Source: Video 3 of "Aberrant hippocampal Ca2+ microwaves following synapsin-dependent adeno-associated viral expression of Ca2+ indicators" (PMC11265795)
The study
The authors inject adeno-associated viruses carrying genetically encoded calcium indicators into the mouse brain, film neuronal activity in vivo by two-photon microscopy through an implanted window in the following weeks, and compare brain regions, indicators, virus doses and expression methods.

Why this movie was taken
It shows a shallower layer of hippocampal CA1, the stratum oriens, about 25 µm beneath the hippocampal surface, for comparison with the stratum pyramidale (about 100 µm deep) in the same animal. The mouse carries Scn2a A263V, a model of genetic epilepsy, and is filmed about 7 weeks after injection of AAV1 Syn.GCaMP6s. The synapsin promoter drives the calcium sensor GCaMP6s (grey, brighter when calcium rises). Single panel, field about 350 x 350 µm, excitation 940 nm, acquired at 15 frames/s and played at 5x speed; no clock or scale bar is evident in the two frames supplied. The caption's cross-reference to another video's time point is inconsistent, but it states 7 weeks directly.

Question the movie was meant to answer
What does calcium activity look like in this layer over time, in cell bodies and in the surrounding neuropil, and how is it distributed in space?

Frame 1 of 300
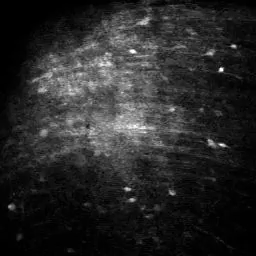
Stratum oriens is mostly wiring: the basal dendrites of CA1 pyramidal cells, whose bodies lie deeper, receive excitatory axons from CA3 and CA2, while scattered interneurons, including the somatostatin-expressing O-LM type, are driven largely by local pyramidal axons and inhibit the pyramidal cells in return. The frame fits this layout, with a couple of dozen well-separated cell bodies, some spindle-shaped with a short process, set in dense neuropil with fine, roughly parallel fibres. The sparse cells are probably interneurons, though synapsin labels both classes and displaced pyramidal cells are possible.

Action potentials open voltage-gated calcium channels, and synaptic input adds calcium through NMDA receptors; GCaMP6s reports the sum, with decay lasting about a second or more. Scn2a A263V is known to be a gain-of-function change in the sodium channel Nav1.2, which should favour excitability. The movie asks whether the neuropil and somata rise together, separately or in spreading patterns.

At this moment a few somata are strongly fluorescent and others faint, while the neuropil signal is concentrated in a broad, uneven patch, with a few fibres standing out. This could reflect local calcium elevation in many dendrites and axons, but uneven expression or a tilted focal plane would look the same in one frame; only change over time can separate them.

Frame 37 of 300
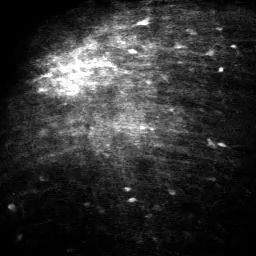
A local group of neurites is undergoing a strong, sustained calcium rise while much of stratum oriens stays near its earlier level. The neuropil patch near the edge of the labelled tissue, roughly 100 µm across, changes little at first, then fills in from scattered bright spots and strands until it is nearly saturated. Stable brightness elsewhere and cells that hold their positions argue that static expression or a focus shift cannot explain this rise.

The build-up looks gradual, unlike the fast, tissue-wide rise expected from one synchronous volley. Neighbouring basal dendrites and local axons are probably being recruited progressively, with calcium accumulating through repeated firing and synaptic input. The patch mainly intensifies in place, so spread is not yet established. A spindle-shaped soma nearby also brightens, as do a couple of distant cells, but most somata do not follow.

Nav1.2 gain of function could favour this, as could effects of viral indicator expression; this movie alone cannot separate them.

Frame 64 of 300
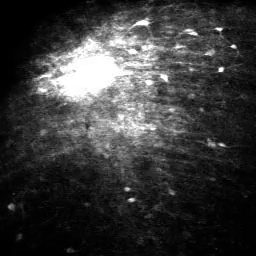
The calcium rise now looks like slow local recruitment: neurites on the tissue-interior side of the patch join progressively, turning a mesh of active strands into a continuous, saturated core. The core's centre shifts inward by a few tens of micrometres, and fine fibres ahead of it brighten late, while strands at the outer margin stop filling in and perhaps begin to dim. This now supports modest spread, beyond the in-place intensification I described earlier, though saturation hides the true peak.

Action potentials cross such distances in milliseconds, so gradual synaptic recruitment, or diffusing potassium or glutamate, is more plausible; these remain guesses.

Two somata just ahead of the patch brighten early, before the core nears them, and several more distant cells on the same side follow, some with processes becoming visible. If they are interneurons, excited pyramidal axons may be recruiting them. The central neuropil rises weakly and patchily, and most somata on the far side show no sustained rise, so the activity remains regional.

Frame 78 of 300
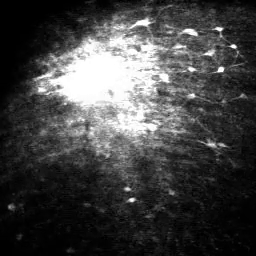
The calcium rise is now recruiting neuropil on a broader front. The saturated core extends another few tens of micrometres into the tissue, while the central neuropil, previously weak and patchy, brightens as a second focus that nearly joins it. This second focus intensifies from its own scattered spots before the core arrives, so a simple advancing edge does not explain everything; shared synaptic input may be priming several sites. Small dark gaps, probably unlabelled somata or vessels, stay distinct inside the bright region, so out-of-focus glow is unlikely to be the sole source.

Along the outermost rim the neurites keep losing signal, so recovery has begun at the tissue edge while the rest of the core is still growing inward.

Ahead of the front, more somata brighten and their long processes become visible while the neuropil around them rises only slightly. If these are interneurons, pyramidal axons may be driving them at a distance, and their inhibition could restrain the spread, but this is untested here. The far-side cells barely respond.

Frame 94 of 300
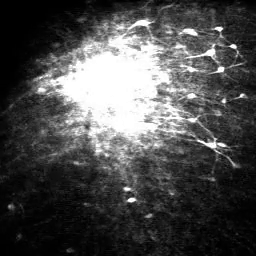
The two neuropil foci have merged into one continuous calcium-rich territory, as the mesh of neurites between them fills in. Most of this happens early in the interval; the inward edge then slows, leaving a ragged border of separate strands. Along the outermost rim recovery is now clear: neurites there have lost most of the rise they made at the start, while the core just inside them stays saturated. The event therefore already has a recovering rear as well as an advancing front.

Beyond the slowing border, the scattered cells respond more strongly. A few somata brighten together with long processes, some reaching back toward the active core, while the neuropil between them rises far less. Calcium throughout soma and processes suggests repeated firing with spikes invading the dendrites, as is known for O-LM cells. If these are interneurons excited by pyramidal axons, their inhibition could help slow the spread, but limited excitatory connections would also fit. On the far side, several cells brighten moderately with little neuropil change around them, so the neuropil event remains regional.

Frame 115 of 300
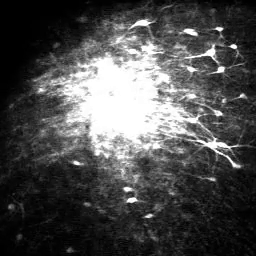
The calcium event is now travelling: neurites recruited first are recovering while deeper-lying territory in the tissue is still joining. Recovery spreads inward from the outer rim, and the solid core there breaks up gradually into separate strands and dark gaps. On the interior side, the mesh just beyond the former second focus fills in, mostly early in the interval. The saturated territory is widest about midway, equivalent to a disc roughly 150 µm across, and then loses at the rear more than it gains in front. Recovery here requires calcium influx to fall below pumping and extrusion; spike adaptation, synaptic depression or inhibition could cause that.

Neurites between the core and the cluster of long-processed cells also brighten, and that cluster reveals more of its branches, consistent with continued firing. Because these putative interneurons stay active while neuropil beside them is recruited, their inhibition, if present, is not enough to halt local spread.

More cells on the quieter far side, including a spindle-shaped one, now brighten with little neuropil change around them, suggesting longer-range synaptic drive rather than arrival of the front.

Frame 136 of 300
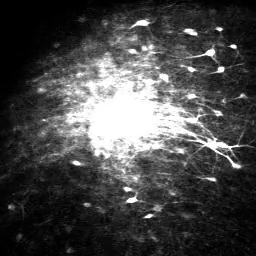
Recovery is now outpacing recruitment. Neurites in the early-recruited outer half of the core drop out of saturation, slowly at first and then faster midway through, and dark gaps reopen among separate strands. The interior border advances little, with only slight filling, so the solid core shrinks as its centre keeps shifting inward. Recovery roughly follows the order of recruitment, as if each patch sustains activity for a limited time and then fails locally, perhaps through synaptic depression, sodium-channel inactivation or inhibition.

As the neuropil fades, a few somata on the recovering side stand out, still bright. Beyond the core, some cells' thin processes dim while their somata stay bright. Thin processes clear calcium faster than cell bodies, so lasting somatic signal need not mean continued firing. The long-processed cluster stays bright throughout its branches, more consistent with ongoing drive.

On the far side, one cell reveals its process and a faint branched neighbour brightens, suggesting that long-range recruitment continues even as the core contracts.

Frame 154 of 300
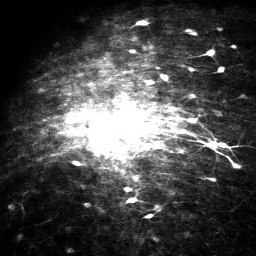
The calcium event keeps moving through the tissue as it shrinks: neurites in the early-recruited outer half go on recovering while recruitment continues deeper and picks up along one flank. The outer portion falls out of saturation mainly in the first half of the interval, as gaps close on the interior border. Over the same period, the side opposite the long-processed cluster fills in as two prongs that follow the roughly parallel fibres, and the gap between them narrows. This fits local synaptic drive along those fibres, though diffusing potassium or glutamate could also contribute.

Within the recovering zone, a soma beside another bright cell becomes distinct again. Both had brightened before the core covered them, so the clearing neuropil has unmasked a cell that was already active. The long-processed cluster stays bright, but a few somata on the early-recovering side fade, so the distant cells no longer act as one group. On the far side, cells and thin processes brighten modestly ahead of the front, again suggesting long-range excitation.

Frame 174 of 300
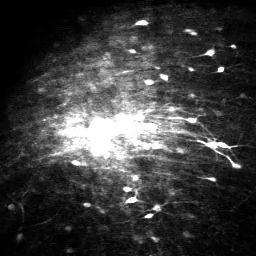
The calcium-rich neuropil is now recovering from both sides, leaving a saturated band along the roughly parallel fibres. Neurites on the outer side continue to drop out, fastest in the first two thirds of the interval; soon after, dark gaps open in the more recently recruited interior part. The latest-joining neurites are therefore fading too, so recovery no longer simply follows the order of recruitment, as I suggested earlier. A shared brake such as inhibition, or waning drive from the core, could explain this better than a fixed local duration. On the flank, one prong stays solid while the other breaks into strands, so the push along the fibres has stalled.

The long-processed cluster keeps bright somata and thick branches, but its finer branches and those reaching toward the core dim, suggesting weakening drive. Yet on the far side, the faint branched cell brightens and reveals long processes, and another branched arbor becomes clearer. Distant recruitment therefore outlasts the peak of the core, probably through synaptic connections rather than a spreading front.

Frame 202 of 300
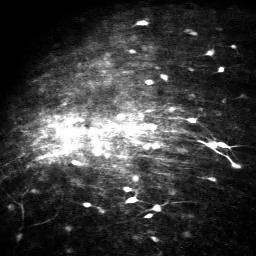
The calcium event has resumed its travel along the roughly parallel fibres, away from the long-processed cluster, so the stall I described was only a pause. Neurites on that flank join steadily over the first two thirds of the interval: the gap between the prongs fills in and fine strands beyond them brighten. The older centre and the end nearer the cluster meanwhile break into strands, most clearly late on, and rounded somata emerge as the neuropil clears. Recovery in one place with recruitment in another weakens my idea of a brake shared across the territory. Excitation passing along local axons to fresh dendrites, while recently active ones tire or are inhibited, fits better, though potassium or glutamate could assist.

The far-side branched cell brightens further, and the arbor on the advancing flank sharpens before the front reaches it, again suggesting synaptic drive. The long-processed cluster stays bright, but several cells on the early-recovering side dim, so distant drive is probably shifting too.

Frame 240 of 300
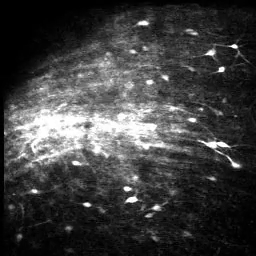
The calcium event travels further along the roughly parallel fibres and then turns. Neurites on the advancing flank fill in over the first half of the interval. From about a third of the way through, neurites beside the band on its outer side begin to brighten too, so a new front leaves the band sideways, back toward the tissue edge. The band itself loses its solid core later, starting on its interior side, so recruitment there was again brief. This still fits excitation passing along local axons into rested dendrites, while recently active neurites tire or are inhibited.

On that flank, one soma brightens while the nearby branched arbor dims, although the front has engulfed neither, so the arbor's earlier sharpening did not herald its recruitment. The far-side branched cell and its processes fade, suggesting its drive is waning, while the long-processed cluster keeps its bright somata.

On the early-recovering side, two cells abruptly reveal several processes late on. Renewed firing could do this, but the tissue slips sideways by a few micrometres at the same moment and many fibres change together, so a new focal plane is the likelier reason. The outward front began well before this slip and cannot be explained by it.

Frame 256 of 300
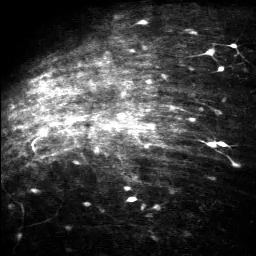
The front that left the band now sweeps outward through the flank and reaches the tissue edge beside the original focus. Spots and strands along its path intensify in order, those nearest the band first and those near the edge last, crossing roughly 60 µm and leaving a bright mesh near the edge in the second half. Much of this tissue was only weakly active, or silent, during the first pass, so the event is mainly recruiting rested neighbours; the original focus itself climbs only to about its starting level. Meanwhile the band thins and breaks up, fastest on the flank recruited last, where a curved process emerges. This opposite behaviour argues against a simple brightness change. The path suggests that recently active tissue is refractory and steers the front around it, although recovered tissue at the rim may also take part.

The somata do not follow as one group. The long-processed cluster stays bright, although a branch to its outlying soma dims, and several interior cells fade. The far-side branched cell keeps dimming; thin processes that become visible near it may only reflect the recent change in focal plane.

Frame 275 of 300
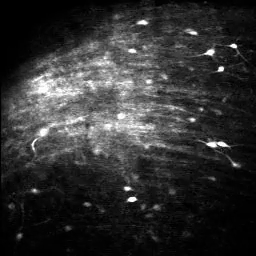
The calcium event is now subsiding across most of its territory. Neuropil calcium in the band along the fibres drops out of saturation, fastest in the first half of the interval, and the mesh behind the outward front thins too. The front makes its last step into a narrow rim at the tissue edge and goes no further, leaving only a compact focus there. Running out of labelled, rested tissue would stop it, as could inhibition or loss of recurrent drive, which would also explain why the band and the newer mesh fade together.

The fading neuropil unmasks rounded somata and a bipolar cell lying along the fibres, to which the curved process belongs. Its shape fits a horizontal stratum oriens interneuron. Its soma stays bright and its processes dim only a little, suggesting it still fires, although high expression could contribute.

Elsewhere, the paired somata of the long-processed cluster stay bright while their thinner branches and the outlying soma dim, as expected if drive is waning and cell bodies clear calcium more slowly. The far-side branched cell loses signal in soma and processes alike, so it is probably falling silent. One soma at the edge of the old core brightens, so activity is not uniformly shutting down.

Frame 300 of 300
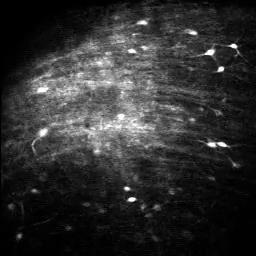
The event keeps subsiding, but neuropil calcium has not fully settled by the end of the movie. Neurites around the compact focus near the tissue edge lose signal steadily, fastest in the first half, leaving a single bright soma; part of what I called a neuropil focus was therefore this cell body. That margin still ends above its level in the first frame. The bipolar cell's processes also dim while its soma stays bright, consistent with weakening drive and slower somatic calcium clearance. In the last few frames the central band and several somata brighten together, but the tissue slips at that moment, so this cannot be read as renewed recruitment.

The long-processed cluster keeps bright somata, but the branch to its outlying soma fades further.

Overall, this layer shows a slow, regional neuropil event that travels inward, follows the fibres and curves back to the edge through mostly rested tissue, while scattered somata, probably interneurons, follow individual time courses. Similar slow travelling events recur in the companion movie of wild-type CA1 expressing the same indicator, so the Nav1.2 mutation is not required for them. Indicator expression is a likelier common factor, though the mutation could still modify the event.

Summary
Stratum oriens combines dense neuropil, mainly basal dendrites and axons of pyramidal cells, with scattered cell bodies that are probably interneurons. GCaMP6s reports calcium entering through spikes and synaptic input.

Times are given as frames. The movie covers about 20 s if every acquired frame was kept, or longer if frames were dropped or averaged for 5x playback.

At frame 1 calcium is low to moderate. By frame 37 neurites near the tissue edge show a strong rise, and by frame 94 two foci have merged while the outermost rim is already recovering. The territory is widest near frame 105, equivalent to a disc about 150 µm across. By frame 154 the saturated core lies roughly 65 µm from its frame 78 position. After a short stall it travels along the parallel fibres until about frame 230. From about frame 215 a front also leaves this band sideways, reaches the tissue edge beside the original focus near frame 256, and subsides by frame 300.

Scattered somata brighten on individual schedules, many well away from the core. Recurrent excitation with local fatigue or inhibition could explain the travel, but this is a guess.

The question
The movie answers the descriptive question clearly for this one event. Neuropil calcium rises in a confined, slowly travelling territory and not across the whole layer (frames 37, 78, 154 and 240), then falls close to its starting pattern except at the outer margin, which stays higher (frame 300). Somata are active separately: cells outside the core brighten with their processes by frame 78, and the long-processed cluster stays bright from frame 154 to 240.

The answer is only partial for amplitude and for somata inside the core, because saturation hides both. Focus changes slightly near frame 236 and again near frame 295, so fine processes cannot be compared across those points. Cell identity and cause remain open.

The companion movies add context. In stratum pyramidale of the same animal (Video 2) a compact bright territory also travels slowly, so the event type is shared by both layers. In wild-type CA1 (Video 1) such territories appear at least three times, so the mutation is not required and events can repeat. Aberrant activity with GCaMP6 expression is known in transgenic cortex (PMC5604087), and viral GCaMP6s causes seizures when expressed in dentate gyrus (PMC10998915). A GCaMP-free electrical recording is still needed.

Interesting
1. The active territory changes direction, stalls and curves back toward the edge (frames 154–256), mostly through tissue that the first pass had spared or only weakly activated. This could mean active patches become refractory and steer the front around them. I am confident of the path, unsure of the mechanism. Between frames 37 and 154 the core's centre moves about 0.8 µm per frame, or about 12 µm/s at 15 frames/s, far slower than ictal discharges in slices that move at about 1 mm/s or less (PMC8797236). Simultaneous field-potential and potassium recording, with local glutamate-receptor block, would test synaptic against diffusive spread.

2. Distant cells fill with calcium, including their processes, while the neuropil around them stays low (frames 78 and 154). They may be interneurons driven by pyramidal axons from the active region. I am moderately confident of distant activation, less so of identity. Somatostatin-Cre labelling with a second-colour indicator, then silencing those cells, would show whether they are recruited and restrain spread.

3. After the event passes, neuropil at the original focus sinks to about 70% of its frame 1 level by frame 202, then returns to about that level by frame 256. This could be a quiet period after intense activity, though frame 1 may already include some rise and part of the return coincides with the focus change. Much of the uneven frame 1 pattern reappears at frame 300, so some of it is probably stable expression or optical depth. I am moderately confident. Longer recordings with a calcium-independent reference fluorophore would test this.

